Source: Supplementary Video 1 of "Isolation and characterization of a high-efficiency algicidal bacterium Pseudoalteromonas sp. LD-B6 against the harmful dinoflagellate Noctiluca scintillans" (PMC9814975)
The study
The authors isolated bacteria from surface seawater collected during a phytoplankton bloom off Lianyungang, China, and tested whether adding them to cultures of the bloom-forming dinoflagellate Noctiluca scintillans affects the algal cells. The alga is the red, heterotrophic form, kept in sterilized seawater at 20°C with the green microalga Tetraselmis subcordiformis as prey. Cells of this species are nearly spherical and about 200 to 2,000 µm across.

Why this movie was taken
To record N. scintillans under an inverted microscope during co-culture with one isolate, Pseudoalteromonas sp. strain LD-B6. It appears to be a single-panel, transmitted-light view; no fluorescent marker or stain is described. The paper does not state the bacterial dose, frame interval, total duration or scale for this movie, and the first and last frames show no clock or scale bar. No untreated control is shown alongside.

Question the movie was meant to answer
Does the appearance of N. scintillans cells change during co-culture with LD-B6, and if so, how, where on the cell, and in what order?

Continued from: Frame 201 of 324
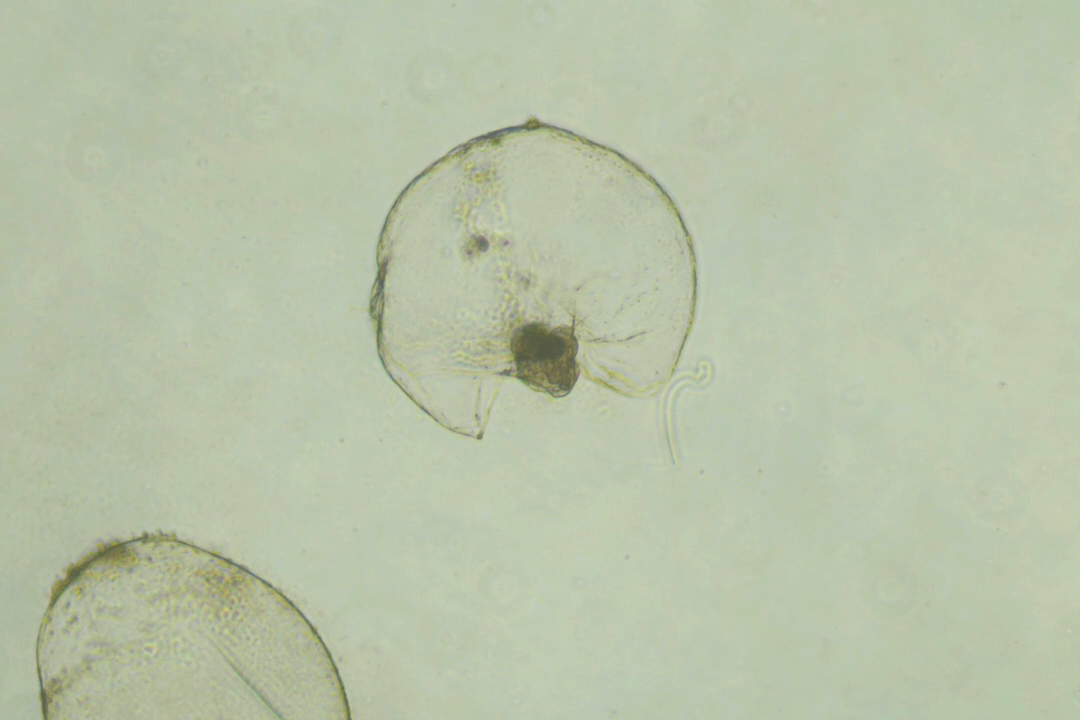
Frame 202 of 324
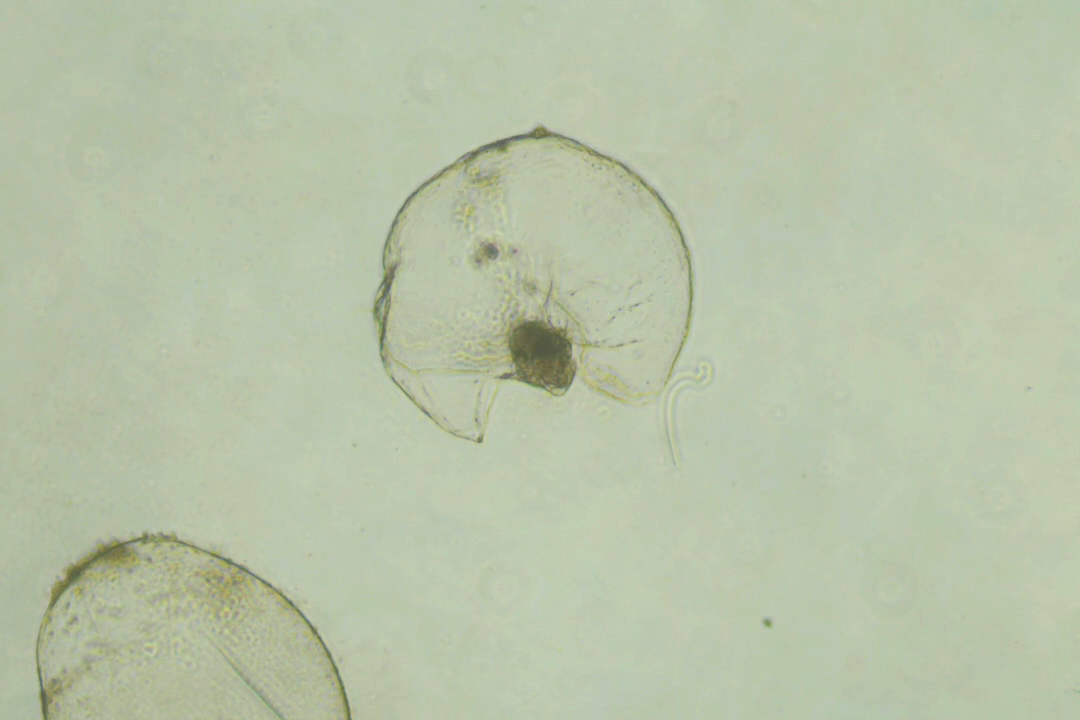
The opened cell collapses further toward its mouth, and the oral cytoplasm now changes as well. The cell narrows by about 2% in one frame step, as much as in the forty slowed frames before frame 199. The wall opposite the mouth sinks, carrying the vacuolar inclusion with it, while the sagging shoulder bulges further outward. The free flap barely moves. The end of slowed playback cannot account for this step, because the frames just before were also all new. It may be a true lurch of the slack wall, although a longer recording gap cannot be excluded. A new large particle appears in the water, but fast bodies had crossed the view between images before, so it does not itself show a cut.

The oral mass loses the notch between its inner lobes and becomes more rounded, through compaction or a slight turn. On its shoulder side, a pale edge now curves inward past it, and the dark spike that touched the mass sits deeper in the cell. The slack pellicle is probably folding around the mass, or its attachment there is loosening; a second tear is not clear. The mass stays tethered on the flap side, without visible spill, and the neighbouring cell keeps its shape.

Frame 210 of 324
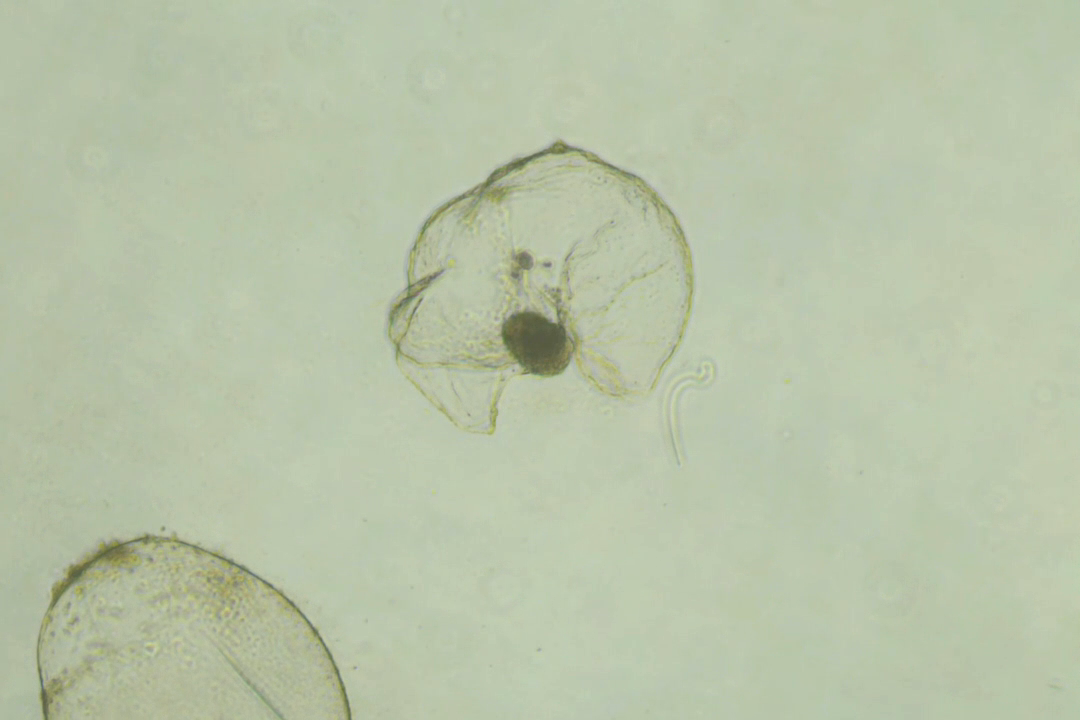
The opened cell has passed from slackening to folding up: its pellicle now forms deep pleats as the space inside shrinks. The creased side buckles into a sharp pleat reaching inward, and the wall opposite the mouth sinks and dents on one shoulder. The cell loses about 5% of its width and 6-7% of its height, with much of the sinking early in the interval. The far side wall barely moves, so the collapse is uneven. The loose filament and the neighbour also begin to shift by a tiny amount the same way, so slight water movement may have helped a slack wall to buckle.

The oral cytoplasm rounds into a smooth, dense oval and withdraws slightly into the cell. The flap and sagging shoulder, which had been spreading outward, now draw back. Dark lines extend from the mass through the shoulder, probably tension folds or strands gathered toward it. The vacuolar inclusion moves closer too. Cytoplasmic contraction may therefore be adding to passive sap loss, although tilt could contribute.

Faint granules are now easier to see just outside the mouth as the cell draws back. They lay in the same place from the start of the recording, before the pellicle opened, so they are not new leakage. The mass remains attached, and the neighbouring cell keeps its shape.

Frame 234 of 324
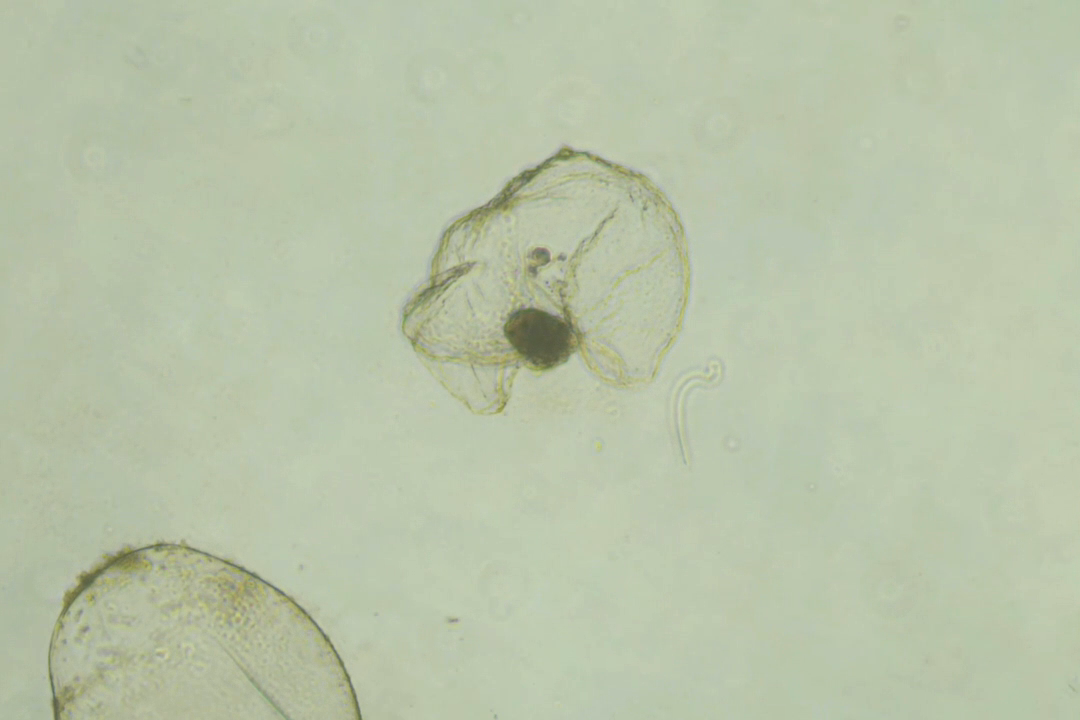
The opened cell keeps crumpling gradually, and its pellicle is drawing together around the oral cytoplasm. Width falls by about 5% and overall height by about 9%, much of the height loss coming from the free flap, which shortens and pulls back toward the mass. The creased side caves in and its pleat reaches deeper, while the far side looks nearly still. The loose filament and the neighbour drift slowly toward that far side, however, so drift could hide some of its inward movement, and how unevenly the cell closes is uncertain. On the far side, a fold running from near the oral mass becomes longer and sharper, as expected if slack pellicle is gathered at a tethered point.

The mass stays compact and attached. The vacuolar inclusion moves away from the caving wall but hardly closer to the mass, so this movement fits passive displacement better than a direct cytoplasmic pull. Flap retraction could still involve residual contraction, curling or tilt.

The granules outside the mouth, present since before the breach, shift only with the loose filament and do not grow into a spill; a particle seen there late is probably drifting. The neighbouring cell rocks and shifts slightly but keeps its smooth, rounded outline, so it shows no matching collapse.

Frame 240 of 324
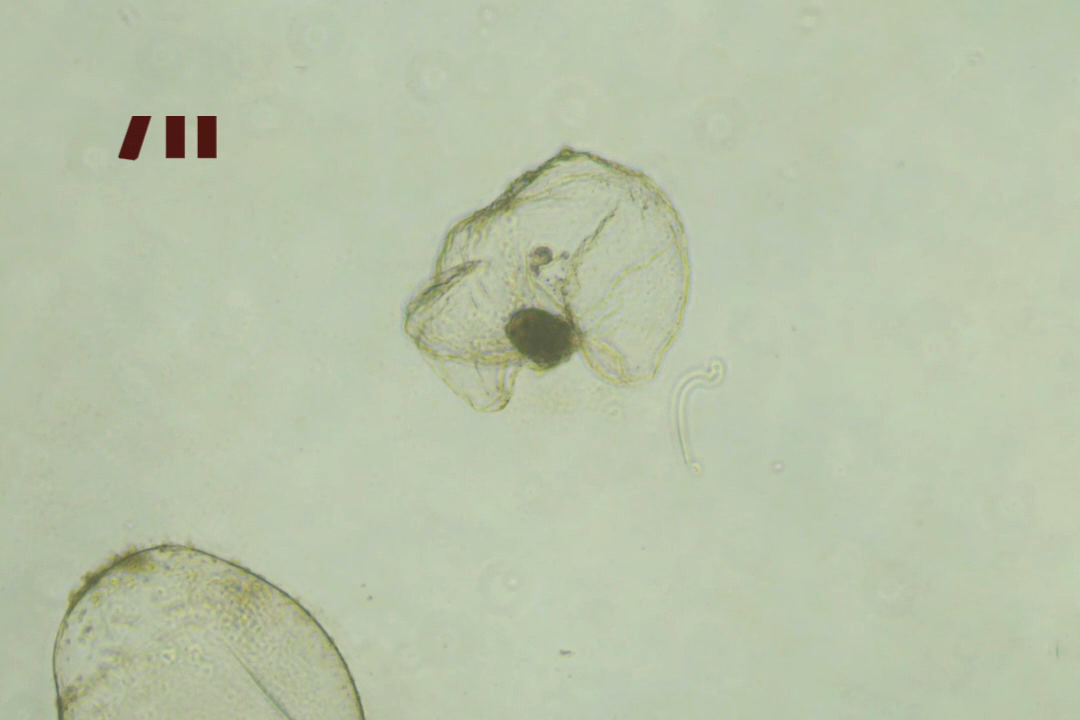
The opened cell is still deflating slowly over these six frame steps, losing about 1% of both width and height, only slightly slower than just before. The creased side and its pleat move toward the oral cytoplasm and the flap draws back a little. The neighbouring cell and the loose filament move the same way, so part of this is shared drift, but the far wall stays put and the distance between the walls shrinks, which drift cannot produce. The dark oral mass stays compact and tethered, and the fold running from it and the vacuolar inclusion keep their arrangement. No new tear or spill appears.

With turgor largely gone, little pressure probably remains to drive sap out, and the pleated pellicle may be resisting further folding. Slow leakage and elastic recoil of the slack envelope would both fit this pace.

The loose filament keeps its shape and shows no movement of its own, although a small round body drifts past its lower end and briefly looks joined to it. A new label is emerging but is unreadable, so no exposure time can be given.

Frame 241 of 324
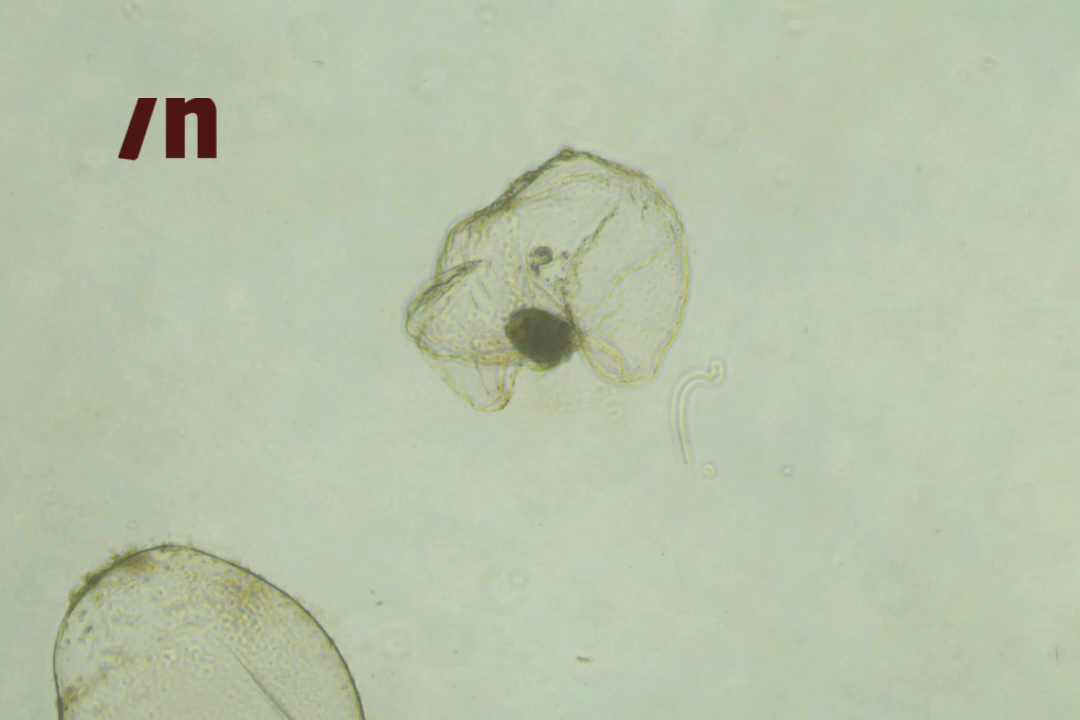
The opened cell does not measurably change over this single frame step. The pleats, free flap and sagging shoulder hold their shapes, and the oral cytoplasm stays compact and tethered. The vacuolar inclusion also keeps its place. Small particles in the water all drift the same way while the cell and its neighbour stay put, so the recording is running and the stillness is real. This fits a slack envelope with little pressure left to expel sap, although one step is too short to show that collapse has ended.

The small round body now lies clear of the loose filament's lower tip and has moved on with the other particles. The filament itself hardly moves, consistent with a shed, inactive tentacle.

The emerging label probably reads 7 h, but it is still incomplete. If so, the deep folding developed within roughly an hour of the 6 h label.

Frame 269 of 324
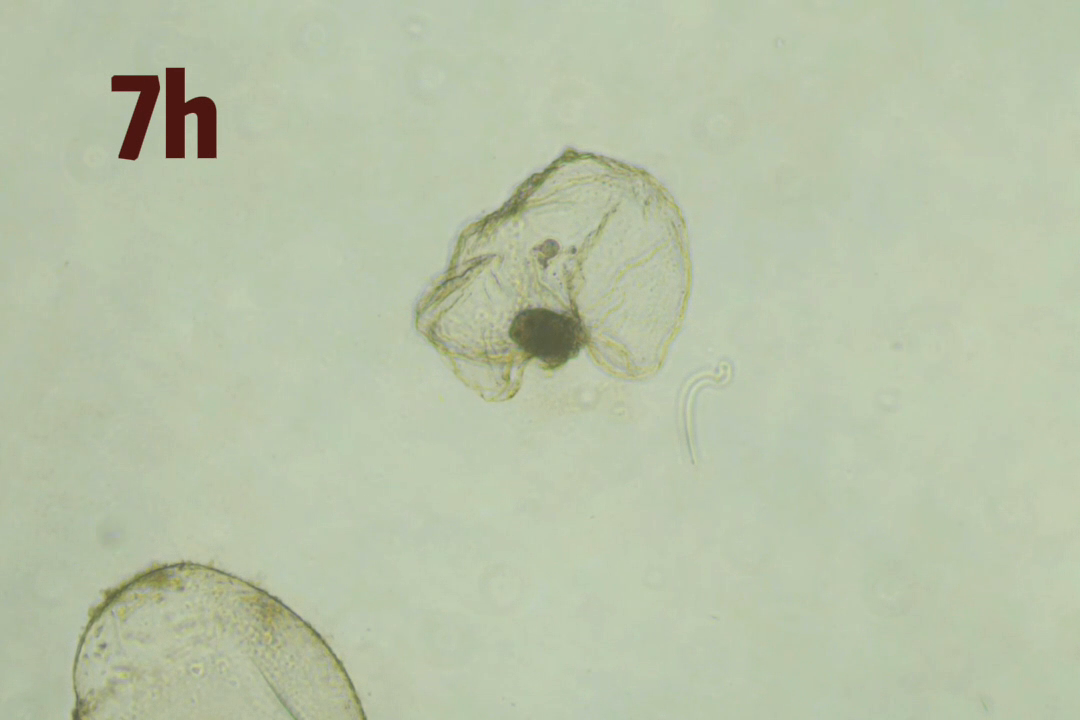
The opened cell is still collapsing slowly, and its pellicle gathers further around the oral cytoplasm. Width falls by about 3% and height by about 5%, with the creased side sinking inward and the free flap shortening and blunting. The far wall hardly moves in the view, but the loose filament and the granules below the cell drift toward it, so relative to its own oral mass the cell is closing from both sides. Drift alone cannot shrink the cell. Little turgor probably remains, and continued sap loss, elastic recoil of slack pellicle or residual contraction could each draw the flap in.

The oral mass stays dense and tethered but turns slightly less oval, with a small knob toward the mouth, perhaps from tilt. The faint granules outside the mouth were there before the breach and keep their pattern, so they give no evidence of leakage.

The neighbouring cell slides partly out of view. Late in the interval its exposed shoulder flattens a little and its granular cytoplasm looks crowded toward that margin. Rolling could explain this, and its outline is still nearly smooth, so early slackening remains only a possibility.

The label now clearly reads 7 h.

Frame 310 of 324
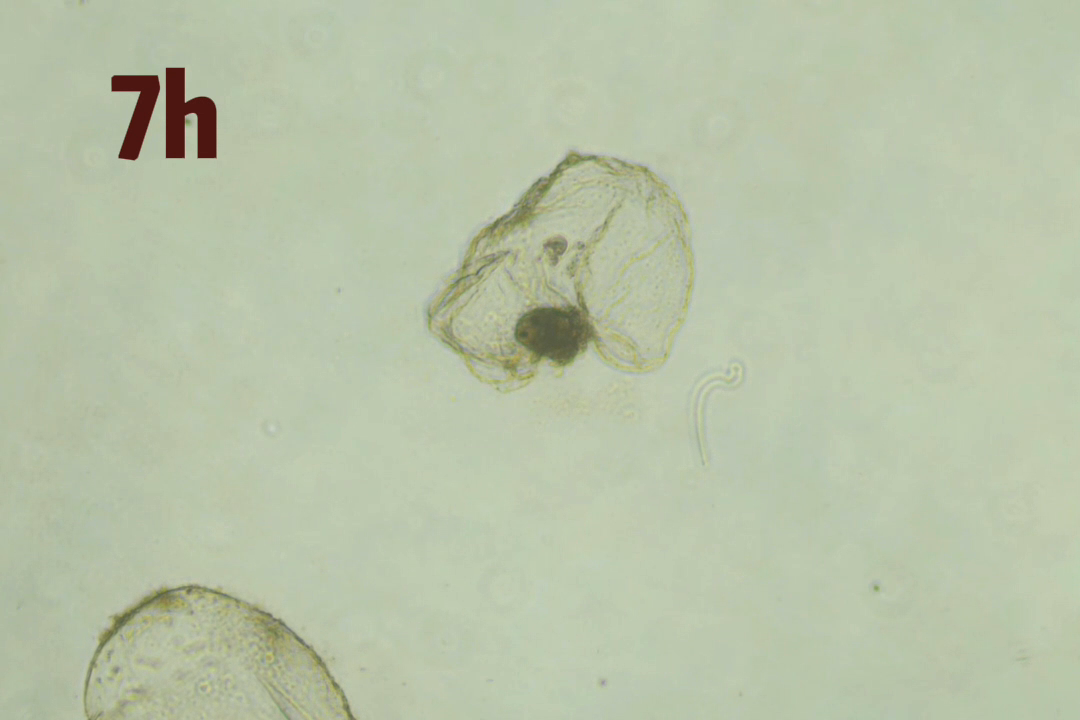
The opened cell is still deflating slowly while the neighbour's pellicle also begins to wrinkle. The opened cell loses about another 3% of its width and 5% of its height, with no sudden step. The wall on the creased side sinks inward, and the free flap draws up and rounds off, so it lies broad and blunt beside the oral cytoplasm. The oral mass, vacuolar inclusion and loose filament all shift the same way, so part of the movement is shared drift, but drift cannot shrink the cell.

The oral mass stays tethered and becomes broader and more irregular. The dark patch at the base of the flap was there at the start and is drawn up beside the mass as the flap folds. The granules outside the mouth keep the pattern they had before the breach, so they are not leakage.

The neighbouring cell slips further out of view, and its exposed margin, smooth until about the start of this interval, becomes finely crinkled. A second fold appears beside the one it always carried. Its surface pattern stays recognisable, so this is probably new slackening, although rolling could bring a wrinkled part into profile. If real, it starts long after the first cell opened, with no breach visible in the part in view. In the opened cell the pellicle remains largely intact, which fits collapse after a local opening better than general dissolution.

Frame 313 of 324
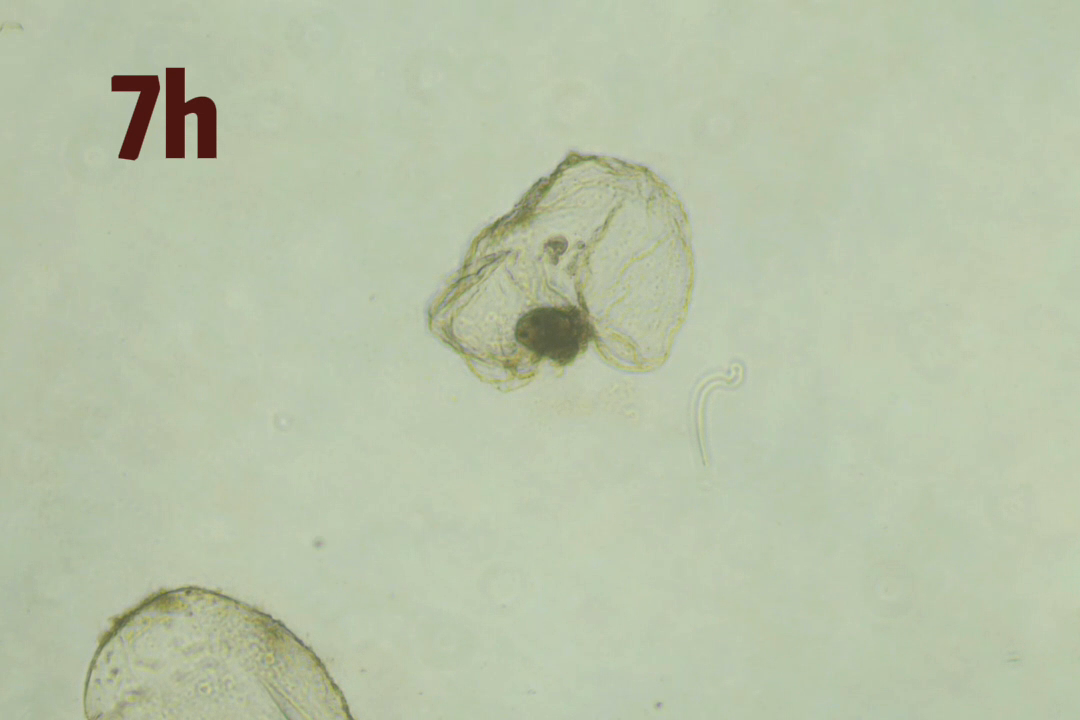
The opened cell does not measurably deflate over these three frame steps. The oral cytoplasm stays tethered, and the blunt flap, pleats and vacuolar inclusion hold their places, as expected for a slack envelope that is now losing volume only slowly. The granules outside the mouth, which were there before the breach, keep their pattern, so no spill is evident. The neighbouring cell keeps its rounded shape, with its visible margin still finely crinkled.

The living activity is in the water. A small dark body, apparently the same one in each frame, crosses between the two *Noctiluca* cells on a gently curved path, going in and out of focus. It covers about half the original diameter of the opened cell per frame, much farther than the other specks and against their slow, shared drift, so it is probably swimming. Its size relative to *Noctiluca* would suit a *Tetraselmis* prey cell, which swims with flagella, though its identity is unconfirmed. If so, some prey remain motile around the 7 h label, while this *Noctiluca* shows no visible feeding response.

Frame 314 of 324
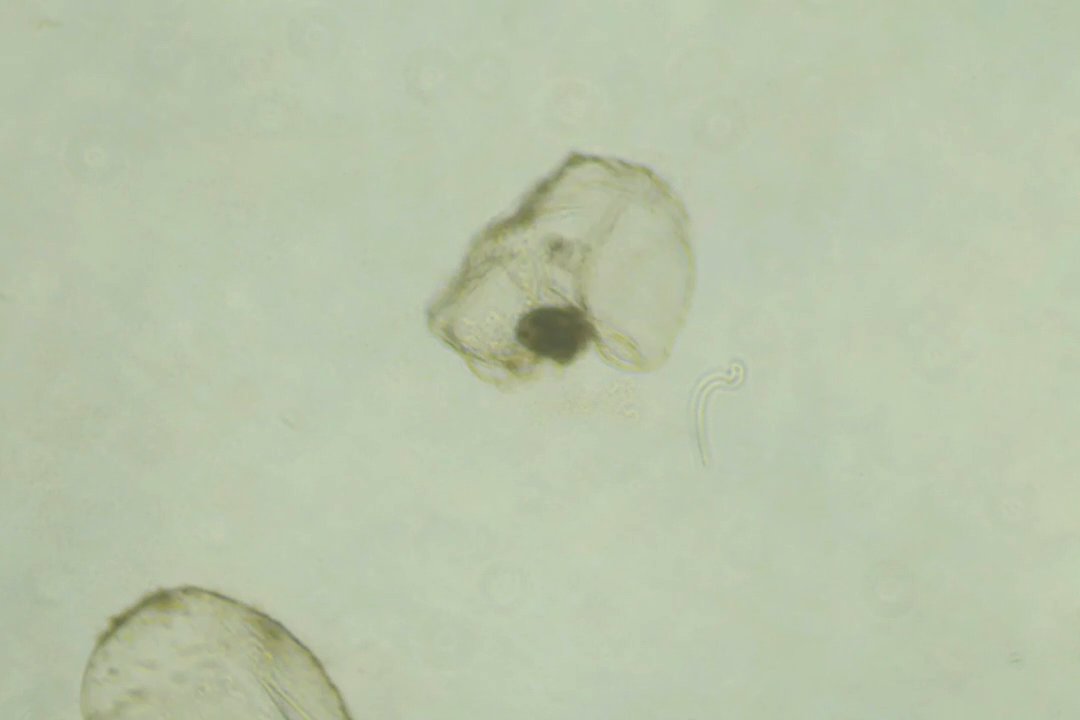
The opened cell does not measurably change over this single frame step. Its pellicle keeps the same collapsed outline, with the blunt flap, the sagging shoulder and the point on the creased side all in place, and the oral cytoplasm stays dense and tethered. This still fits a slack envelope that has lost most of its turgor and now deflates too slowly to detect in one step.

The folds, strands and vacuolar inclusion look fainter, but the neighbouring cell's granules and the surrounding particles soften at the same moment. This is therefore a loss of image sharpness, not strands breaking down or pellicle dissolving. The granules outside the mouth, present since before the breach, neither spread nor increase.

The small dark body that seemed to be swimming can no longer be picked out. It may have left the focal plane or been lost in the blur, so its identity as *Tetraselmis* remains a guess. The 7 h label vanishes without any jump in the cell's form, so this probably continues the same sequence.

